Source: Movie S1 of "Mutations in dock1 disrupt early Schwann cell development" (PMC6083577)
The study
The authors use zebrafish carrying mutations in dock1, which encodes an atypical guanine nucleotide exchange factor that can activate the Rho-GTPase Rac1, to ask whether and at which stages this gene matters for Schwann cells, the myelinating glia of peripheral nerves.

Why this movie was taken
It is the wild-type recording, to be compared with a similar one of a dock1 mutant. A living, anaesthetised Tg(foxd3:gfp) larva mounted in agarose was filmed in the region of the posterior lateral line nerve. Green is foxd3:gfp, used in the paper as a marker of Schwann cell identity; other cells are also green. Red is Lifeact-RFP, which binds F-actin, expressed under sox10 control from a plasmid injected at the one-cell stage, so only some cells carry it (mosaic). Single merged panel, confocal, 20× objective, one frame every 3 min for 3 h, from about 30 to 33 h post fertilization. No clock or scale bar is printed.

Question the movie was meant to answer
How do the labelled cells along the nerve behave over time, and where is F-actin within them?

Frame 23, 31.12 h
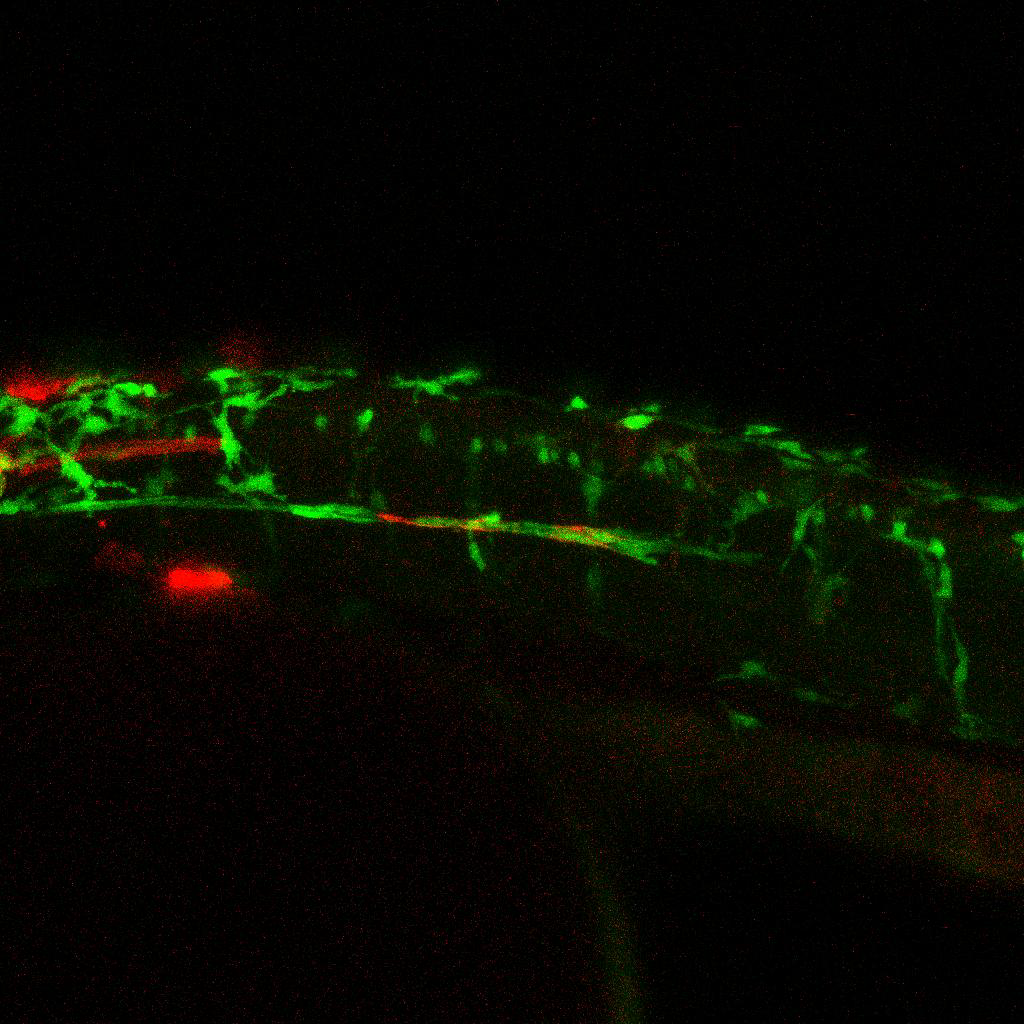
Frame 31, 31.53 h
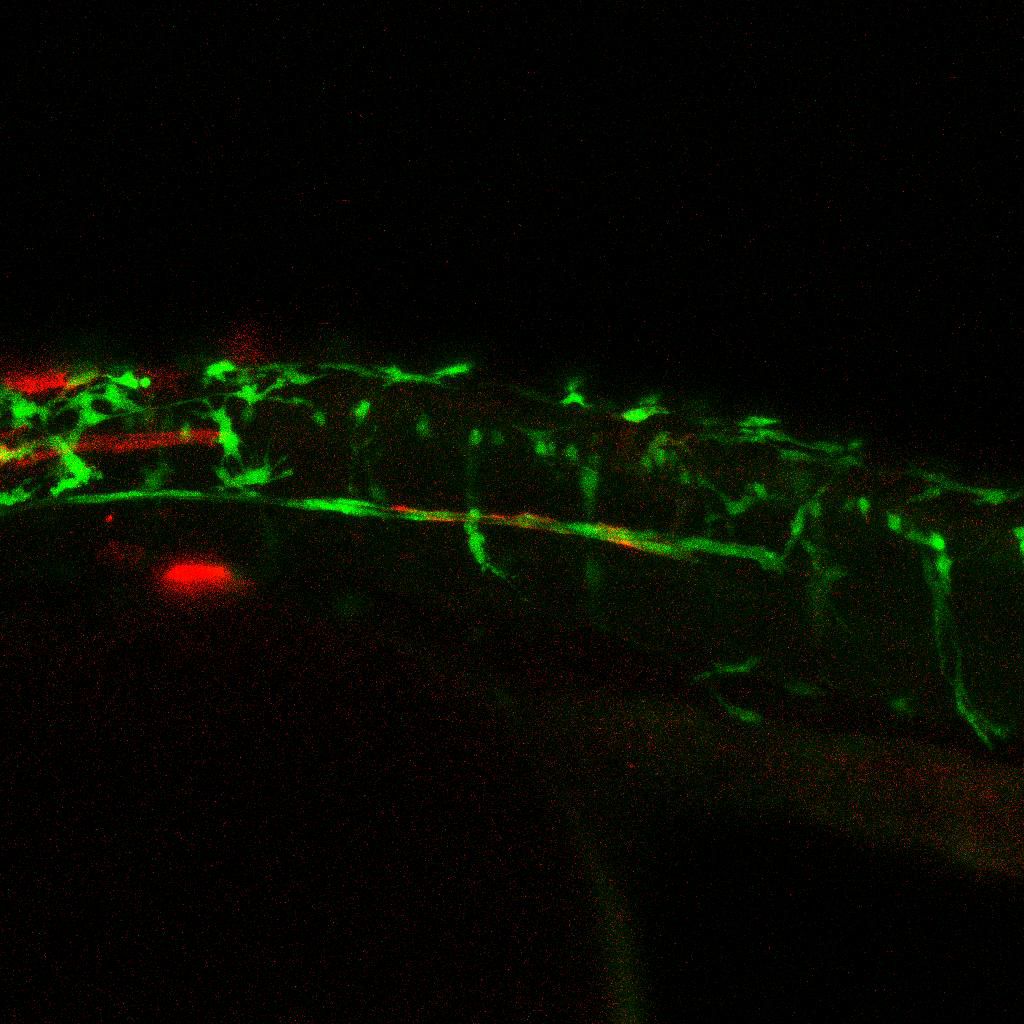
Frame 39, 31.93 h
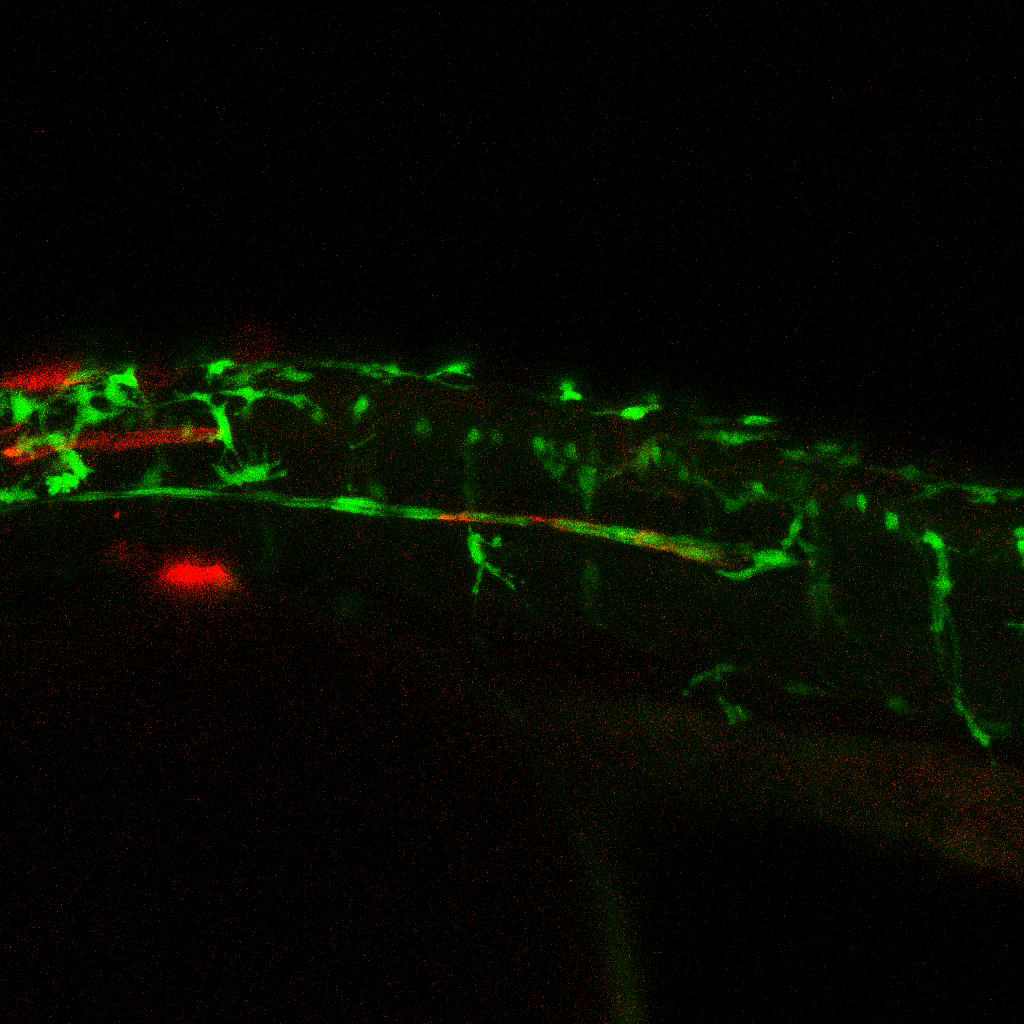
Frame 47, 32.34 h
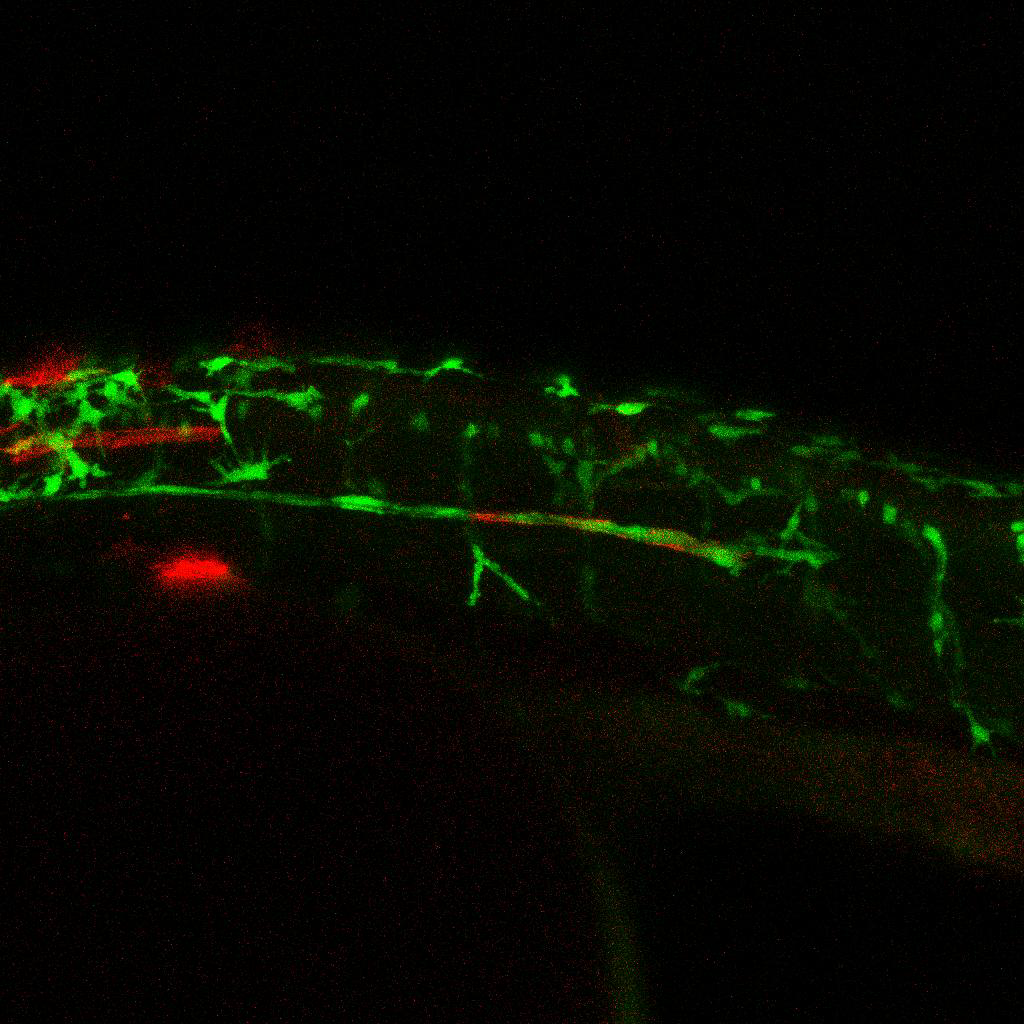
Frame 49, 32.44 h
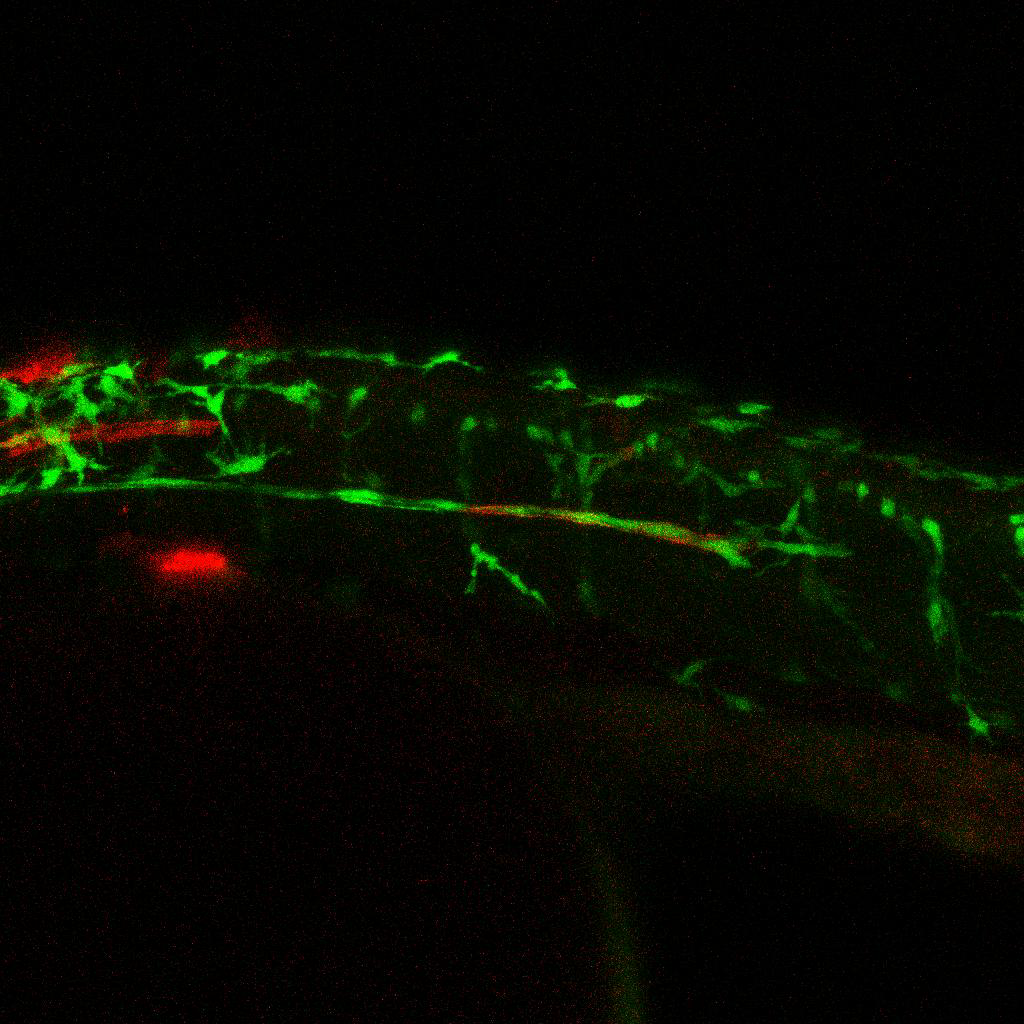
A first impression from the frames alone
The leading glial cell halts, extends a process back toward its follower, and shifts its mass headward. Seen: the strand joining the front cell to the marked follower thins to near background by about 31.8 h. From about 31.65 h a new ventral process grows headward while the compact body stays put. The process then forms a loop with the follower's distal end, and GFP leaves the body and gathers headward. Established: axons guide these glia tailward, so growth back toward a follower is not simple trailing. Inference: a leader that loses contact may turn back to restore it before moving on. It could instead be pausing behind the axon front, or be deflected by the segmental cells. Contact and cell identity are unresolved in the merged view.

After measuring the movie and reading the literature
Leading nerve glial cell turns back mid-migration
In one normal zebrafish, the single glial cell leading the column along a growing nerve stopped, grew an arm back to the cell behind it and shifted its body headward until the two lay side by side; why it did so is not known.

What is missing comes first. The cause cannot be tested with these files: there is no axon, nuclear or membrane label, no 3D data and no ablation, and the event is one leader in one wild-type embryo (1 of 1). The mutant movie gives no repeat (0 of 1).

The behaviour itself is real. After drift correction, the front Schwann cell precursor emerges from the column and its edge advances 98 px in 45 min. At frames 30-31 its tip meets a segmental green strand in projection. The body compacts and its tailward edge stays put for about 27 min. From frames 33-34 a ventral process grows headward, 39 px in 15 min, and meets the follower's end by about frames 41-43. Green signal then moves headward, although the measured amount includes some of the follower. A tailward strand also forms; the two parts look separate at frames 46-49, then recombine into an area close to one cell's. The body ends headward of its halt, with a dim fragment left tailward.

Several measurements go against simple readings. The link to the follower is dim but never at empty-tissue level (23 against 5-6), and the backward process begins while it is stronger, so lost contact as the trigger is not shown. After re-contact the main body does not move on. Contact with a segmental cell fits the order of events best, but this leader had already run past one segmental process without turning, and the mutant's front cell ran past two: 1 reversal in 4 apparent meetings. I therefore give that explanation only about 35%. Finally, the follower's tip advances, pauses and overlaps the leader but never passes its tailward end, so leadership did not visibly change hands. Division is less likely, since the body is never round and the parts recombine, but it stays open.

The source paper does not report this. Its Fig. 4 stills stop at 77 min, before the event, Figure S6 is single-time, and keyword reading found only normal migration and rear F-actin.

The nearest paper opened, PMC4893160, shows zebrafish trunk crest leaders repolarising backward and pausing after a follower is ablated, then resuming on re-contact. Enteric crest cells also reverse unprovoked. What is left as new is modest: one spontaneous case in a glial precursor on a nerve. Filming more embryos with membrane, nuclear and axon labels, then removing the follower or the segmental cell separately, would decide between the explanations.

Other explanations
(a) Turning back after weakened contact with the follower, the first reader's idea (about 25%). For: link weakens to 23 levels; process aimed at the follower; tailward extension resumes at about f42, after re-contact; same pattern as PMC4893160 after ablation. Against: the process starts before the link is weakest, the link never reaches empty-tissue level, and the main body does not move on after re-contact.
(b) Undirected back-and-forth excursion of a front cell with no specific trigger, or waiting for unlabelled axons (about 18%). For: the low 1-of-4 count at segmental strands; enteric crest cells reverse spontaneously. Against: the process runs directly to the follower. Not testable without axons.
(c) Cell division (about 12%). For: two masses joined by a thin bridge at f44-45, apparently separate at f46-49. Against: never spherical (49x28 px at f36), parts recombine, thresholded area 767-952 px at f36-40 against 774+105 px at f52. No nuclear label, so open.
(d) Mistaken ownership of the process or tail strand (about 8%). Against, for the process: continuous with the leader and without Lifeact. The tail strand is less secure.
(e) Drift, focus or display artefact as the whole explanation (about 2%): against; focus may affect how faint the link looks.

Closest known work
Nearest, opened: PMC4893160 (passages). In zebrafish trunk neural crest, after laser ablation of a follower the isolated leader repolarised backward and paused, followers advanced, and the leader resumed only after contact returned. Same: backward protrusion, pause, follower advance, re-contact. Different here: nerve-associated glial precursor, no ablation, contact loss not shown, body ended headward. Left as new: one spontaneous case on the lateral line nerve.
PMC4101823 (passages): wavefront enteric crest cells have low directionality and one tracked cell reversed for an hour.
PMC3367809 (passages): chain model in which leader-follower contact supports persistence.
PMC9129880 (keywords): leader identity in trunk crest; nothing matching found.
PMC4214607, PMC3957165, PMC4181976: search openings only, not opened.

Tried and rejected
Withdrawn from my first version: that the follower moved past the leader. The averaged tip track against the leader's extent shows overlap only. The probability of the segmental-contact explanation was lowered from 50% to 35% after counting meetings.
Rejected trackers: single-frame red tip (690-798 px noise); the red tip before f25, which locks onto a stationary red structure at x about 677; front edge after f28; whole-ROI centroid, which mixes cells.
Considered as repeats and not counted: the isolated bright cell in Movie S3, which is not clearly from the column; and a second Lifeact focus in Movie S3 that sits under a segmental cell and drifts headward about 20 px at f27-32 before going on, which is a follower's actin spot, not a leader's body. Early in the wild-type movie a green-only front emerges ahead of the Lifeact cell at f7-12; a change of leader there is possible but cells overlap.

